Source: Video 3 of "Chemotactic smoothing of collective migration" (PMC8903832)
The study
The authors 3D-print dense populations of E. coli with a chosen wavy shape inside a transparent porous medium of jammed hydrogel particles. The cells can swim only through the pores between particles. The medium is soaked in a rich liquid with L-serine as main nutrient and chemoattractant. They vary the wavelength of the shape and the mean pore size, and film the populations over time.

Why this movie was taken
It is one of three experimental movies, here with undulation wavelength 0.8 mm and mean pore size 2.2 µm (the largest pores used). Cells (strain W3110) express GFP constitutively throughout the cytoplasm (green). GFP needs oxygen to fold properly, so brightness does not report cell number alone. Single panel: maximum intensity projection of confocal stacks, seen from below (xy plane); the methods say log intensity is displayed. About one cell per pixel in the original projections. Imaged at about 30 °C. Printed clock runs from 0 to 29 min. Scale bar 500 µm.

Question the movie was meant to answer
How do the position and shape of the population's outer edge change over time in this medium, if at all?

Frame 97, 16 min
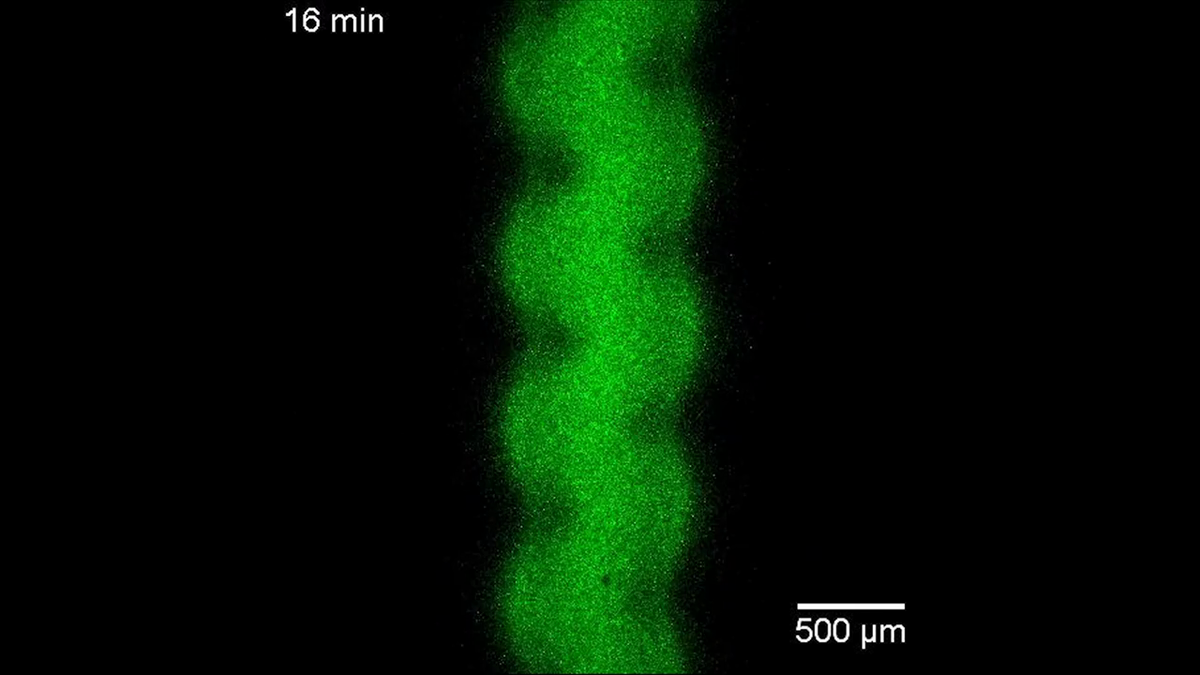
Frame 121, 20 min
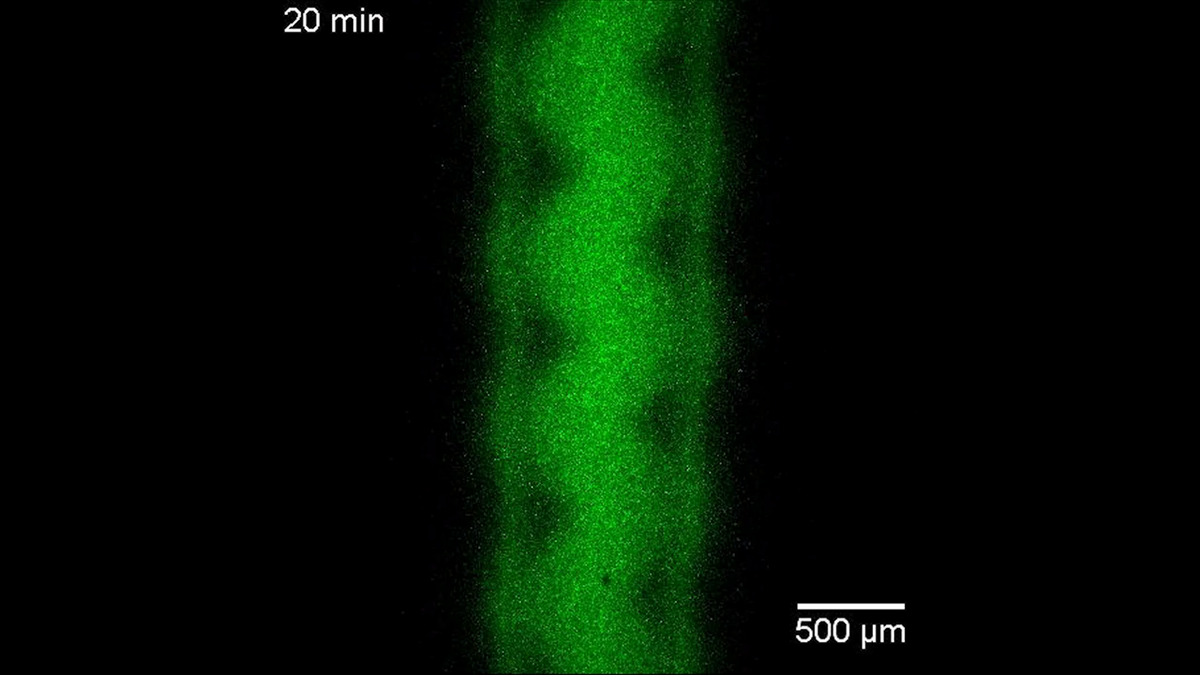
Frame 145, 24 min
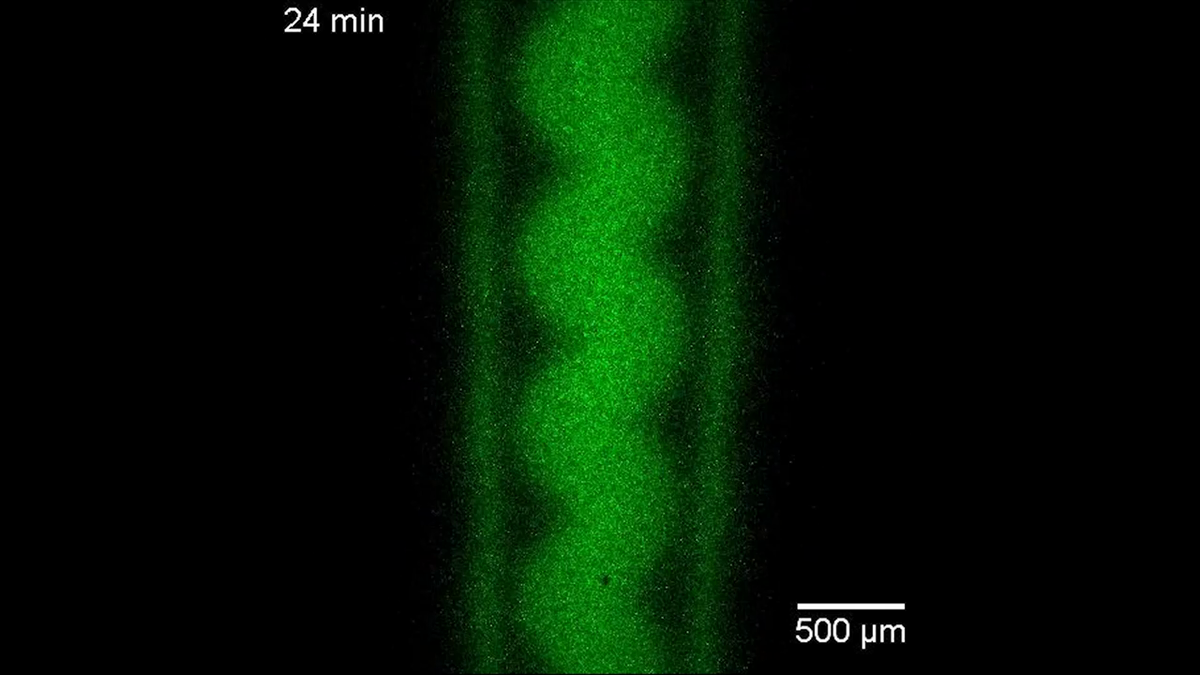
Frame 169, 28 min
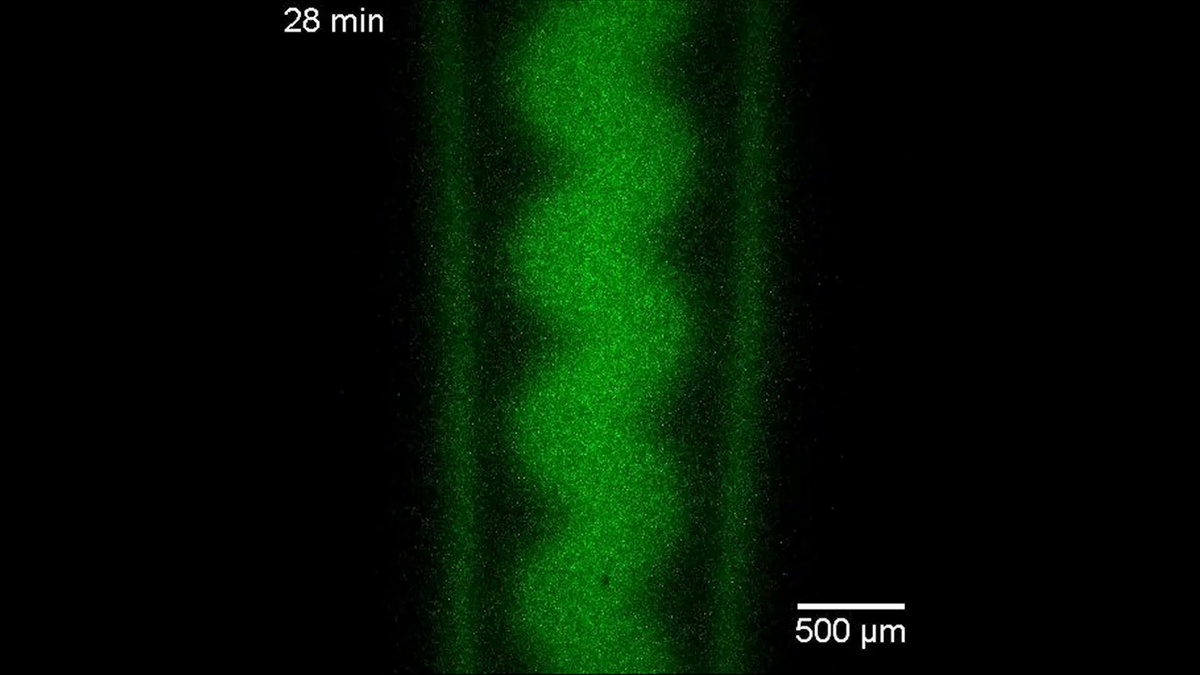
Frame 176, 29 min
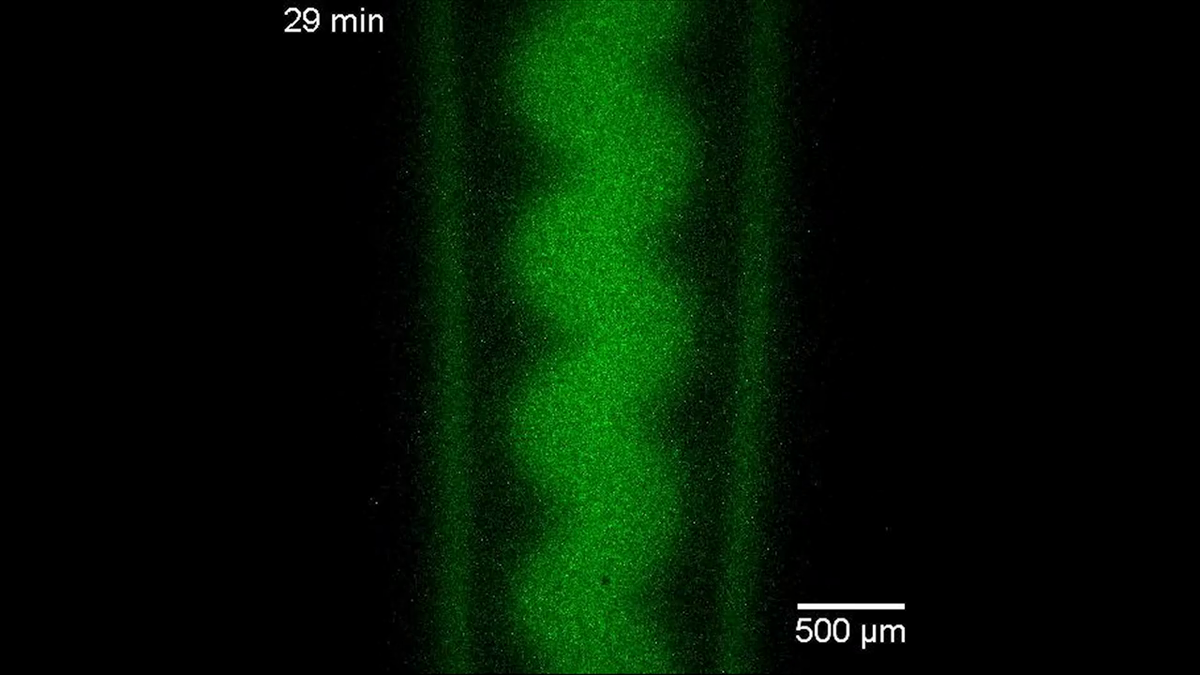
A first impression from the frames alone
After the front detaches, the core's crests fill out again toward the printed outline. At about 22 min the core's crests end visibly inside the printed edge, after their outer cells joined the front. By 28-29 min the core edge is back at or close to the printed crest line. The core also becomes more even, with crests nearly matching the spine, while the spine keeps dimming. A passive remnant in depleted medium should only blur, and bleaching should dim crests too. E. coli in rich media is known to send out successive bands on different attractants, so this could be the start of a second, non-serine advance. It could also be plain hopping from spine to margin, or oxygen returning to crest cells once the dense front has moved away, which would restore GFP signal without any movement.

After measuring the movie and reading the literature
Left-behind bacterial core's rim brightens slightly
After the swimming front detaches from a wavy printed band of E. coli, the rim of the band left behind becomes slightly brighter (at 5 of 6 outward bends) while its middle keeps fading, so its outline looks closer to the printed shape; whether cells moved or only their signal changed is untested, and no second wave is seen.

What cannot be settled comes first. Whether cells moved outward or rim cells regained signal needs photoconversion, an oxygen-independent label or a longer movie. None exists here, and the condition is one sample without replicates. The pixel tests that might have separated the two did not: speckle was uninformative, and per crest the brightest pixels rise about as much as the median.

What is seen: as the front leaves, the crest rim (0-50 µm inside the printed edge) falls from 136 to 79 display units by 23 min, then climbs to 86 by 29 min. Per crest, 5 of 6 rise, by 5.2 ± 1.6 on average. The strip 50-100 µm further in barely changes, and the deep crest falls at 6 of 6. Just outside the print, only 2 of 6 crests rise from 22-23 min because the front's tail is still leaving; from 24-25 min all 6 rise. Beyond 50 µm outside, crests do not gain. Trough rims 50-100 µm outside the print rise at 6 of 6, so this is a property of the margin, not of crests.

The first reader's impression is stronger because the spine fades. Normalised to the spine, the 65% contour moves 35 ± 5 µm outward at 6 of 6 crests and returns to its starting place; the 80% contour recovers only partly. At fixed thresholds the edge moves about 10 µm or slightly retreats. Crests do not come to match the spine.

The favoured account is ordinary spreading of left-behind cells down a steep edge, plus core-wide signal loss. The stated diffusivity, 2.32 µm²/s, gives about 44 µm in 7 min, and a diffusion-plus-loss fit on displayed values agrees. That fit underpredicts the rim gain, and undoing the unknown log display leaves the diffusivity unconstrained. Oxygen or physiology restoring rim signal remains a serious rival. A second advance is not shown: no peak forms and nothing detaches. Successive bands in mixed amino acids are already known.

The passages of the source paper that were read call the inner cells fixed. Fig. 1E hides the crest core under the white printed shape, and the matched simulation has no refill. Hopping spread in this kind of medium is published. What is left is a small rim gain in one movie, cause untested, overstated by eye.

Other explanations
1. Oxygen or physiology restoring rim signal without movement. About 0.25. For: troughs start to rise (20-22 min) before crests (23-24 min), following the front's departure; upper percentiles rise with the median; the rim exceeds the diffusion fit. Against: the paper gives a 2 h delay then a 30 min decay for oxygen-linked loss, which concerns loss, not recovery.

2. Start of a second advance on another attractant. About 0.12. For: rich medium; gain on both flanks; several bands are known in mixed amino acids. Against: no peak, no detachment; crest gain stops within 50 µm of the print (50-100 µm outside up at only 1 of 6 after 24 min).

3. Normalisation/display only: a fading spine makes a nearly static rim look restored. About 0.13 as the whole story, and a large part of the visual effect. For: small absolute changes, threshold 100 not advancing. Against: trough rims rise at 6 of 6, crest 0-50 µm inside at 5 of 6.

4. Growth, or cells dropped by the front returning. About 0.05. Direction cannot be read from a projection.

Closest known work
Nearest: PMC6502825 (opened, passages): a bolus of dilute E. coli in the same kind of jammed hydrogel spreads by hopping and trapping (2 µm²/s at 3.6 µm pores). Same process as favoured here; differs in dilute cells and no front. Left as new: only that the rim of a core abandoned by a chemotactic front gains signal within minutes, in one sample.
PMC8903832 (opened; source): same movie, treats the inner population as fixed; does not measure the core edge.
PMC5988668 (opened, passages): several bands at different speeds leave one inoculum in casamino-acid medium; covers the second-advance rival in kind.
PMC2924242 (opened, passages): model of a travelling pulse plus a stationary remnant; no re-expansion.
PMC6037777 (search abstract only): oxygen limits GFP signal in biofilms.
The 2021 porous-media migration paper cited by the source was not found in search and not read.

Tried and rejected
Half-maximum edge tracking: fails at 18-23 min because the front is still joined to the crest. First diffusion fit: discarded, the time step capped D; redone. Pixel percentiles as evidence for more cells rather than brighter cells: suggested by pooled data, withdrawn after the per-crest check. Speckle contrast and 1-min correlation: not discriminating (a check was a script error). Videos 1 and 2 as replicates: rejected, their paired peaks are a front and the rim of a darkening centre. Linear intensities: not recoverable, log mapping not given.

